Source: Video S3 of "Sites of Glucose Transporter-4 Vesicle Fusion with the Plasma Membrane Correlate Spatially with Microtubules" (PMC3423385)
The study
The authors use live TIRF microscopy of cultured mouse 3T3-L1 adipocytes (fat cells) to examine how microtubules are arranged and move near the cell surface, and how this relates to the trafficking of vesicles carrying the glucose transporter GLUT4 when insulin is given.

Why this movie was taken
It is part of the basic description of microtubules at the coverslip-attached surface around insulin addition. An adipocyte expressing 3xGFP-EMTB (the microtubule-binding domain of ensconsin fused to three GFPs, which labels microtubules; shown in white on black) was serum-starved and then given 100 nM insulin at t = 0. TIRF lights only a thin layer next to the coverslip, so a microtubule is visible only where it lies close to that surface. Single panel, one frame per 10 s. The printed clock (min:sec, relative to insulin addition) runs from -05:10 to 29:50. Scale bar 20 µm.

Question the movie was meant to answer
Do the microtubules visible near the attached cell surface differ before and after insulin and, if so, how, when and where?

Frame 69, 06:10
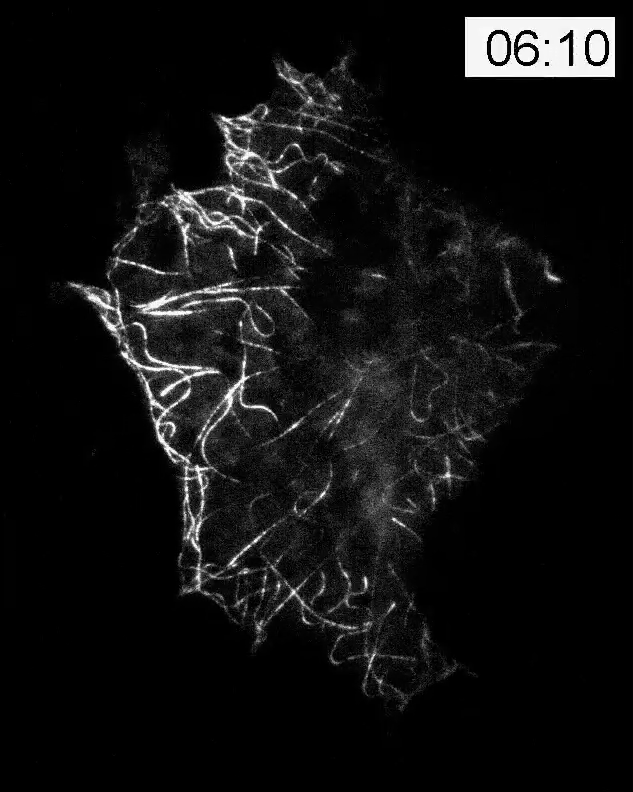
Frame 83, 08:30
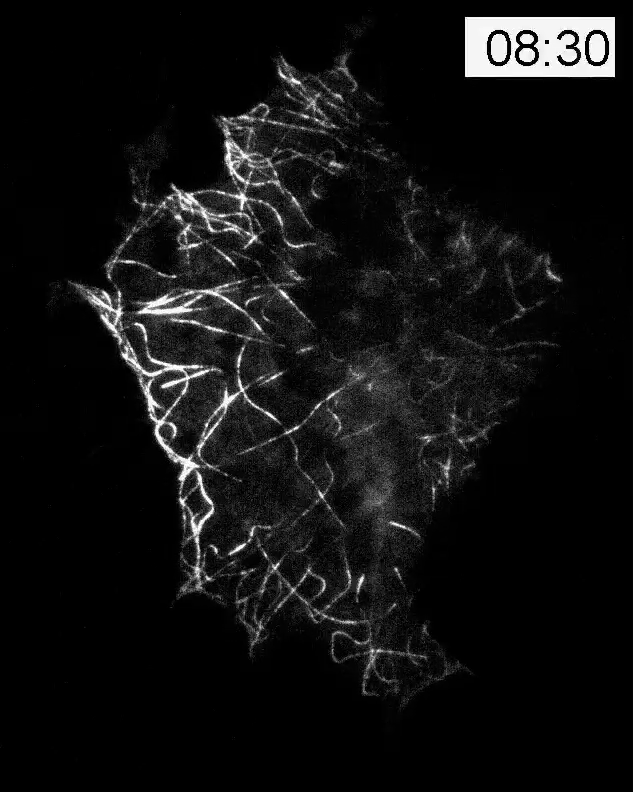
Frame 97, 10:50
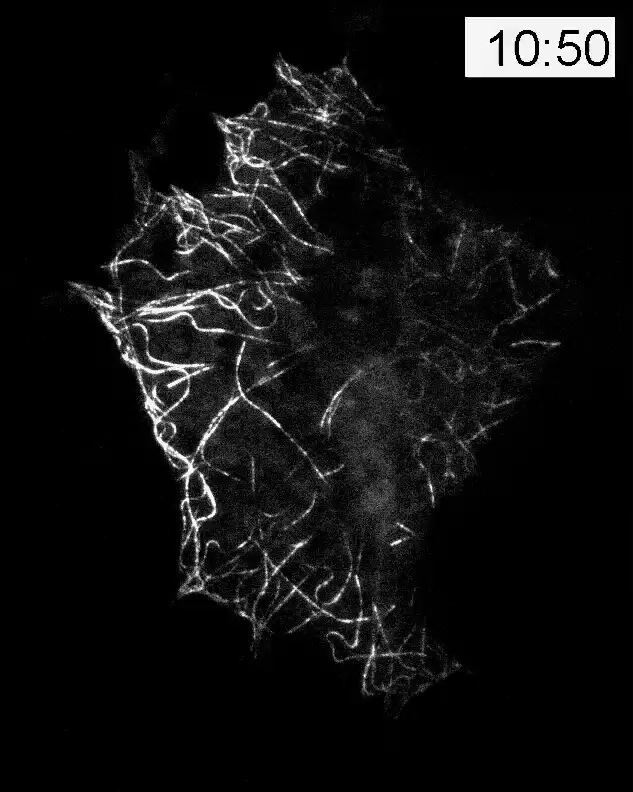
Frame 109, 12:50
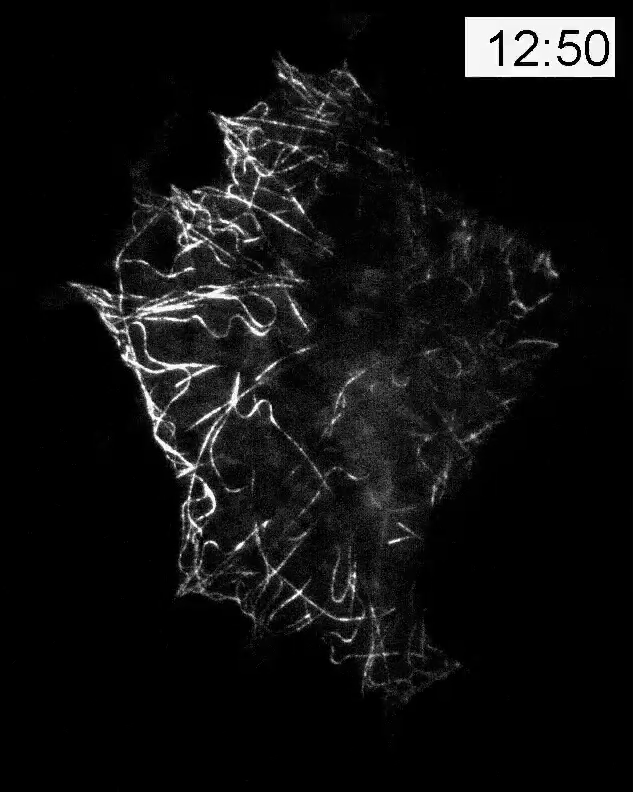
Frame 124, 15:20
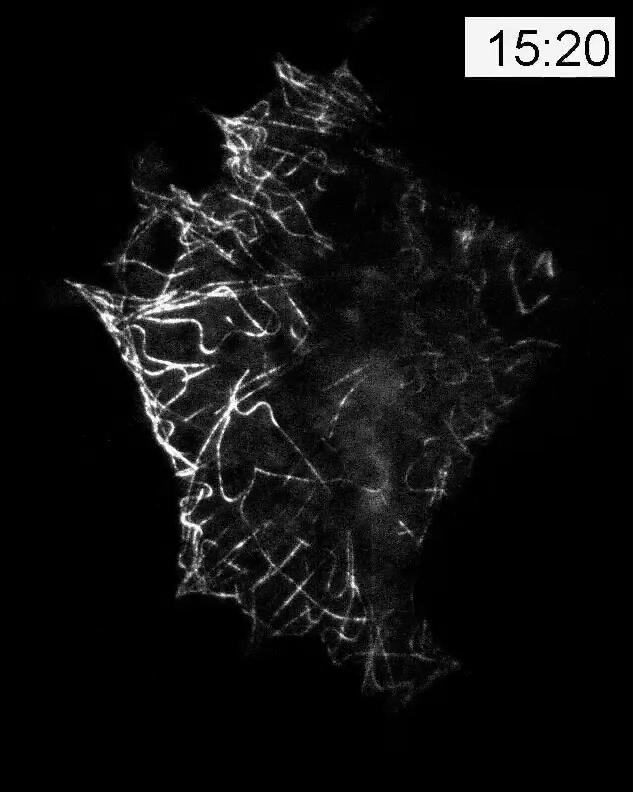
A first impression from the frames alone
The cell margin may spread into the notch after insulin, with microtubules entering later. Seen: before insulin the notch is dark apart from one thin filament reaching out at its side. From about 05:50 to 06:10 a faint veil of EMTB signal lies outside the old margin and remains in later frames. By about 15:20 to 18:50 separate filaments run across this area. Established: insulin can activate Rac and PI3K and cause membrane ruffling. Inference: the adipocyte may extend a thin lamella and then populate it with microtubules. Part of the regional gain would then be new attached area rather than more microtubules per area. The notes treat the outline as fixed.

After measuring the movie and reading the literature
Fat cell edge briefly spreads after insulin
Within minutes of insulin, one fat cell pushed out thin sheets at several places on its edge, and microtubules clearly entered one of them, but the sheets were far too small to explain the rise in microtubules under the cell.

What cannot be tested comes first: there is no vehicle movie, membrane marker, actin marker or Rac inhibition. Insulin as cause, an actin sheet as mechanism, and true extension rather than settling onto the glass are all inferred.

What is seen is real. In the notch of this one cell a dim veil, absent before insulin, starts at about 2 min, advances at roughly 1.3 µm/min and peaks near 19 µm² at 7 min. The first reader's 05:50 is when it shows at normal contrast. Cell-body brightness is steady on that side and empty regions stay dark, so noise, gain and focus do not explain it. Four other margin sites, picked from the map of gains, behave alike: 5 of 5 have no new area before insulin and peak at 7 to 14 min. Two have almost vanished by the end, and the whole-cell gain of 2.2-2.9% falls to between +1.2 and -1.7% depending on threshold. This is transient ruffling more than spreading.

Microtubules clearly enter 1 of 5 sheets, the notch. They are first detected there at 5.5 min, while the sheet is still growing, and are obvious later. The top site is ambiguous; the other three have little or none. The lone filament seen before insulin was already shortening then, so that part is not an insulin response.

The interesting consequence, that new attached area inflates the microtubule gain, fails in this cell. Microtubule length rises 48%, area 1.7%, so density still rises 46%, matching the paper's 1.4-fold in 18 cells. Only 1-2% of added length lies in new area; a permissive detector raises the share to 7-16%, but of a much smaller total and still a few µm.

Other movies help little. Margins grow in 2 of 2 other insulin movies with a baseline, one confounded by GLUT4 brightening and one mostly late; the one without insulin shows no growth but is drugged and cropped. None shows microtubule entry.

The source paper already says attached area increases in some cells after insulin, limits its GLUT4 measurement for that reason, and divides microtubule area by cell area. Insulin-induced ruffling in these cells under TIRF is established, and Rac1-driven microtubule growth into lamellipodia is known elsewhere. The observation is confirmed but ordinary, and its worry about density is negligible here. Only a one-notch sequence remains undescribed.

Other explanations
1) Protrusion due to liquid exchange or handling, about 15%. For: frames 33-37 are out of focus after addition; no vehicle movie. Against: growth continues for minutes and peaks at 7-14 min at different sites.
2) An existing lamella above the TIRF field settling onto the glass, about 15%, possibly together with the main reading. For: TIRF cannot exclude it. Against: a steadily advancing front.
3) Focus, gain or bleaching artefact, about 2%. Against: constant left-body intensity, near-zero empty regions. The right-half median does fall from 23 to 16 late, which can only hide veil, not create it.
4) A neighbouring cell's process, about 3%. Against: the veils stay attached to this cell's own edge; the top one later leaves a detached-looking blob, which weakens this a little.
5) New area explains the microtubule rise: rejected for this cell.
Rivals overlap, so values do not sum to 100.

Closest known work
PMC3423385 (opened): nearest. States attached area increases in some cells after insulin; does not describe the veils, their timing or microtubule entry.
PMC4354152 (opened by keyword): live TIRF of Lifeact in 3T3-L1 adipocytes; insulin increases ruffles and peripheral actin. Same kind of edge activity, by actin marker, no microtubules. It cites earlier actin-eGFP work (not opened).
PMC3404095 (opened by keyword): active Rac1 drives lamellipodia and microtubule growth into them; other cells, no insulin.
PMC3180068 (abstract only): IGF-I lamellipodia need Rac1 and stathmin; breast cancer cells.
Left as new: only the single-notch description in an adipocyte of a shortening process, then a sheet, then microtubules.

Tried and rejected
Gain or focus as source of the veil; drift; noise. New area as source of the microtubule rise. My earlier claim that microtubules enter only after the sheet peaks: withdrawn, first ridge at 5.5 min against a 7 min peak. Lasting spread: not supported at two of four thresholds. Entry as a general feature of the sheets: only 1 of 5 clear. S1 as a clean repeat: probe brightening. Upper-right veil in S2: present before insulin. Topmost-pixel edge tracking: caught a background speck, replaced in a check.

